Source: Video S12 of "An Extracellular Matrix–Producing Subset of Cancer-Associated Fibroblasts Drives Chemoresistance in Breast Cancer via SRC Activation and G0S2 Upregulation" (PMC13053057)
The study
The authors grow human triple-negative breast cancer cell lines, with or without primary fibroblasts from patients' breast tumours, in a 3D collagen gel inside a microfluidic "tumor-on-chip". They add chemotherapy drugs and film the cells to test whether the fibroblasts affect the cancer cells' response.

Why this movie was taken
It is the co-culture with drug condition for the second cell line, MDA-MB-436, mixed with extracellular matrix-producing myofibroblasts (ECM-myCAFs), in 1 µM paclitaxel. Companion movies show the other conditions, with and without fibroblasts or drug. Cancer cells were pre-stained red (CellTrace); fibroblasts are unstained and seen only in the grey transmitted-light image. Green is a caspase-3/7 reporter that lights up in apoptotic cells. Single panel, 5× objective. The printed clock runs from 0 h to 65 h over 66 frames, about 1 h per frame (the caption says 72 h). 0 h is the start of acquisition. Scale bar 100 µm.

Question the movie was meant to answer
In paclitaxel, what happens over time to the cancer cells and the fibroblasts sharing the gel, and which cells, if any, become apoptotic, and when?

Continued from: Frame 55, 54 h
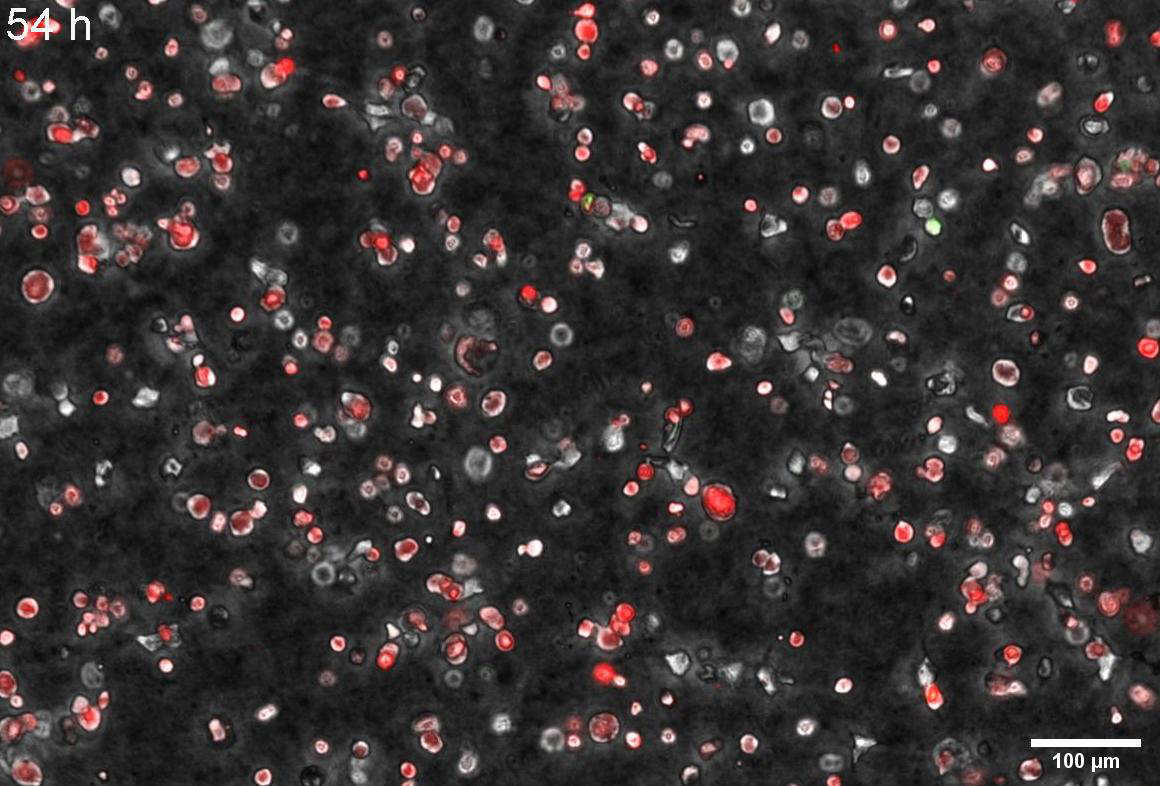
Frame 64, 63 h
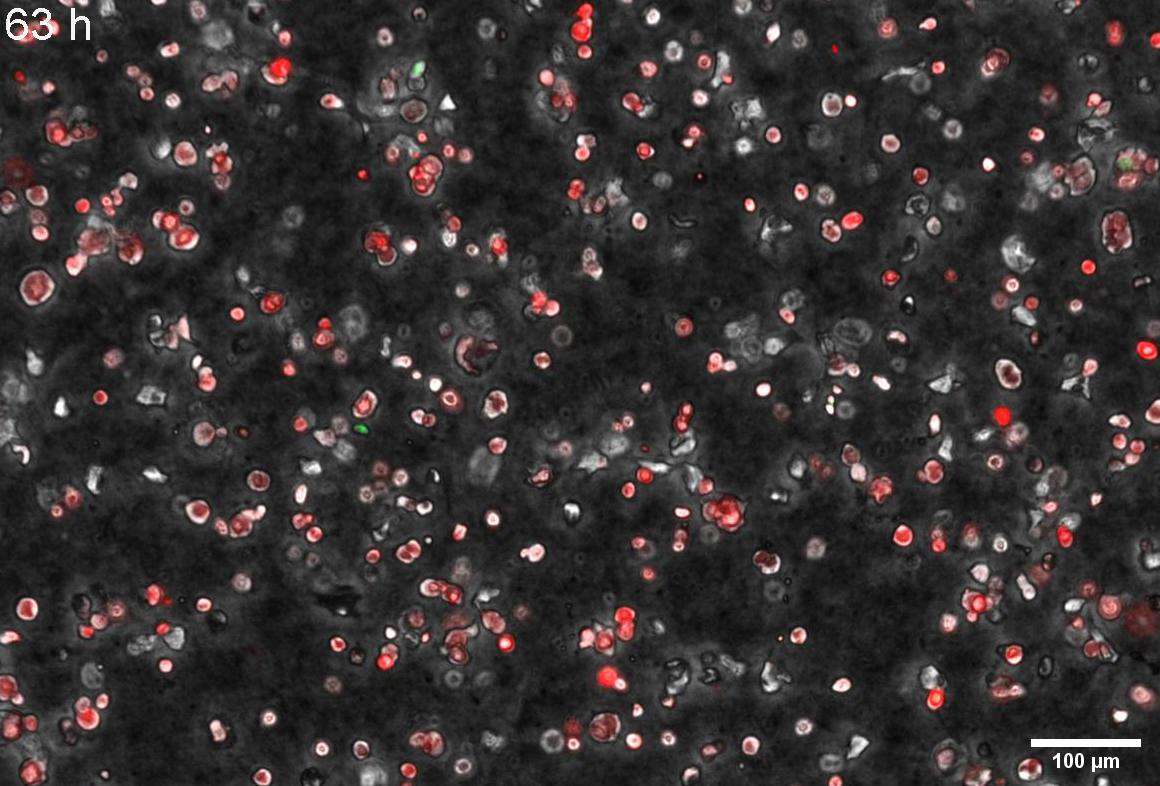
Apoptosis stays at a low, staggered level, but it finally reaches the large cancer cell right of centre that had outlasted the earlier giants. This cell is caspase-negative through 56 h, when it already has internal lobes. A small patch of caspase-3/7 signal appears at 57 h and brightens every hour to 61 h; by 62 h the signal is gone and the cell is a lobed, dimmer body, with a bulge separating from it at 63 h. The activation is slow and local, and the later lobes fit blebbing. Its CellTrace falls by only about a third, so its contents leaked out less completely than in the earlier giants. Death more than two days into treatment fits slow, cell-specific damage, and the spread CAF beside it did not prevent it.

A few bodies without obvious CellTrace, possibly CAFs, also turn positive. Beside the upper-left CAF cluster two neighbours do so in turn: one lights at 57 h, is brightest around 59–60 h and fades after 61 h, while the other becomes positive from about 60 h and stays so. Another in the lower centre is positive from 56 to 58 h, and a small one near the centre lights at 63 h. Other CAFs survive, and some next to the giant and at mid-gel spread into broad, angular shapes, so contractile, adherent fibroblasts persist. Most cancer cells remain caspase-negative.

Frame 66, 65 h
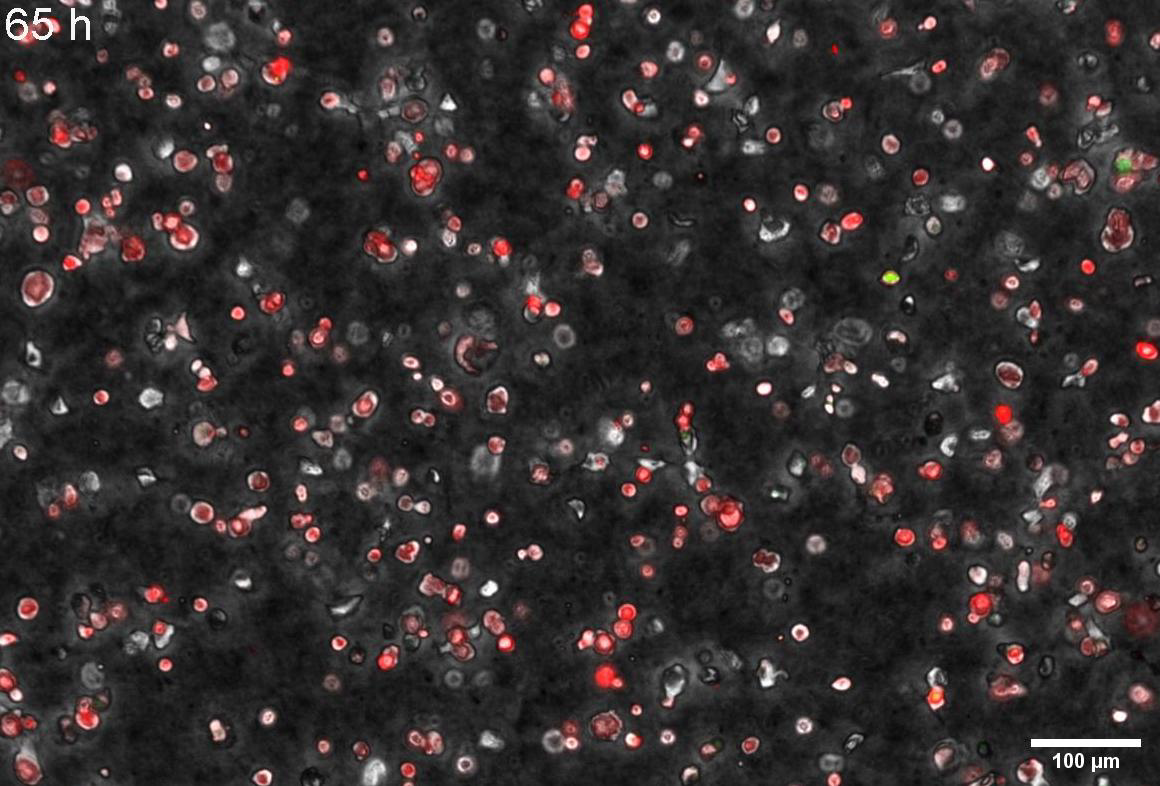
Apoptosis stays sporadic to the end of the movie, and two small cancer cells show again how differently dying cells progress. A compact cell in the upper right part of the gel is caspase-negative at 63 h, turns on caspase-3/7 at 64 h and is brighter at 65 h with its body still whole. Another, right of the first central giant's crescent-shaped remnant, loses nearly all its CellTrace by 64 h, shows only a faint caspase tint and is a pale ghost at 65 h. Its membrane probably leaked within about an hour, so counts of positive cells at any one time underestimate total death.

The second of the two positive bodies by the upper-left CAF cluster rounds up brightly at 64 h and goes dark by 65 h, while the small one near the centre is already dark at 64 h. Some CAFs retract and others keep pointed processes, so a contractile population survives. Most cancer cells are still caspase-negative after 65 h, although this does not show that they can still divide.

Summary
MDA-MB-436 cancer cells and contractile ECM-myCAFs share a collagen gel while paclitaxel stabilises their microtubules. At 0 h the cells are largely viable, with tailed cancer cells, long CAF spindles and almost no caspase-3/7 signal. By 7 h many cancer cells have rounded up and CAFs have shortened, probably because stabilised microtubules cannot remodel; some CAFs later re-extend. In the drug-free co-culture, long CAF spindles persist. Cancer cells then die one at a time. Giants turn caspase-positive from about 9, 18, 19, 27 and 57 h, and smaller cells do so throughout. The 18 h giant had first split into several bodies at 11–15 h and re-joined by 17 h, as in a failed multipolar division. Many dying cells lose signal within hours as contents leak, while others stay positive for a day. CAFs retract together around 22 h, recover, and retract again at 25 h. Between 41 and 45 h about twenty bodies become positive, mostly without CellTrace and several of them recognisable CAFs; only two or three remain positive by 54 h. At 65 h most cancer cells are caspase-negative, and some CAFs are still angular or pointed.

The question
The movie answers this partly. Both populations undergo apoptosis, but on different schedules. Cancer-cell deaths are scattered from the first hours to 65 h, and most cancer cells never become visibly caspase-positive. Fibroblast death is rare early (one probable CAF at 18–19 h), then peaks at 41–45 h, without eliminating the CAFs. The 16, 37, 54 and 65 h frames show the low level outside that burst. Four companion movies show no comparable burst: paclitaxel on cancer cells alone, paclitaxel on CAFs alone (another patient), the untreated co-culture and untreated CAFs all stay below about ten positive bodies at that time. With one field per condition, this cannot separate an effect of drug plus co-culture from a fault in this chip. Nor does it show that CAFs protect cancer cells: few are positive at once in paclitaxel without CAFs too, until a raised background at the end of that movie spoils the count. Brief signals and corpses that lose their dye mean total death is underestimated, and unstained bodies may include dye-poor cancer cells.

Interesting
1. CAFs die in a burst at 41–45 h, often retracting before caspase activation. Lost adhesion could remove survival signals, or a chip disturbance could stress them. The timing is clear, the cause uncertain. Replicate chips, labelled CAFs from the same patient with and without drug, and adhesion or caspase inhibitors would separate these.

2. CAFs retract and re-extend almost together at 22–25 h, which suggests a shared cue acting on living, contractile cells. I am fairly sure of the synchrony. A chip or imaging disturbance is a strong candidate, because CellTrace dims across the field at 20–22 h. The untreated co-culture shows a similar dimming at about 27 h, yet its CAFs stay extended, so paclitaxel may make CAFs less able to hold their shape when disturbed. Logging chip conditions, tracking collagen displacement and inhibiting ROCK or myosin would test it.

3. Giant cancer cells, probably polyploid, differ widely in fate: one dies within hours, one splits, re-joins and then dies, and another lasts until about 57–62 h and keeps much of its CellTrace. Paclitaxel can kill breast cancer cells through multipolar division (PMC10602348), so cell-cycle timing may set when each giant dies. Confidence is low because few giants were followed. A nuclear reporter, a membrane-integrity dye, imaging every few minutes and drug washout would reveal mitotic errors, mode of death and any regrowth.

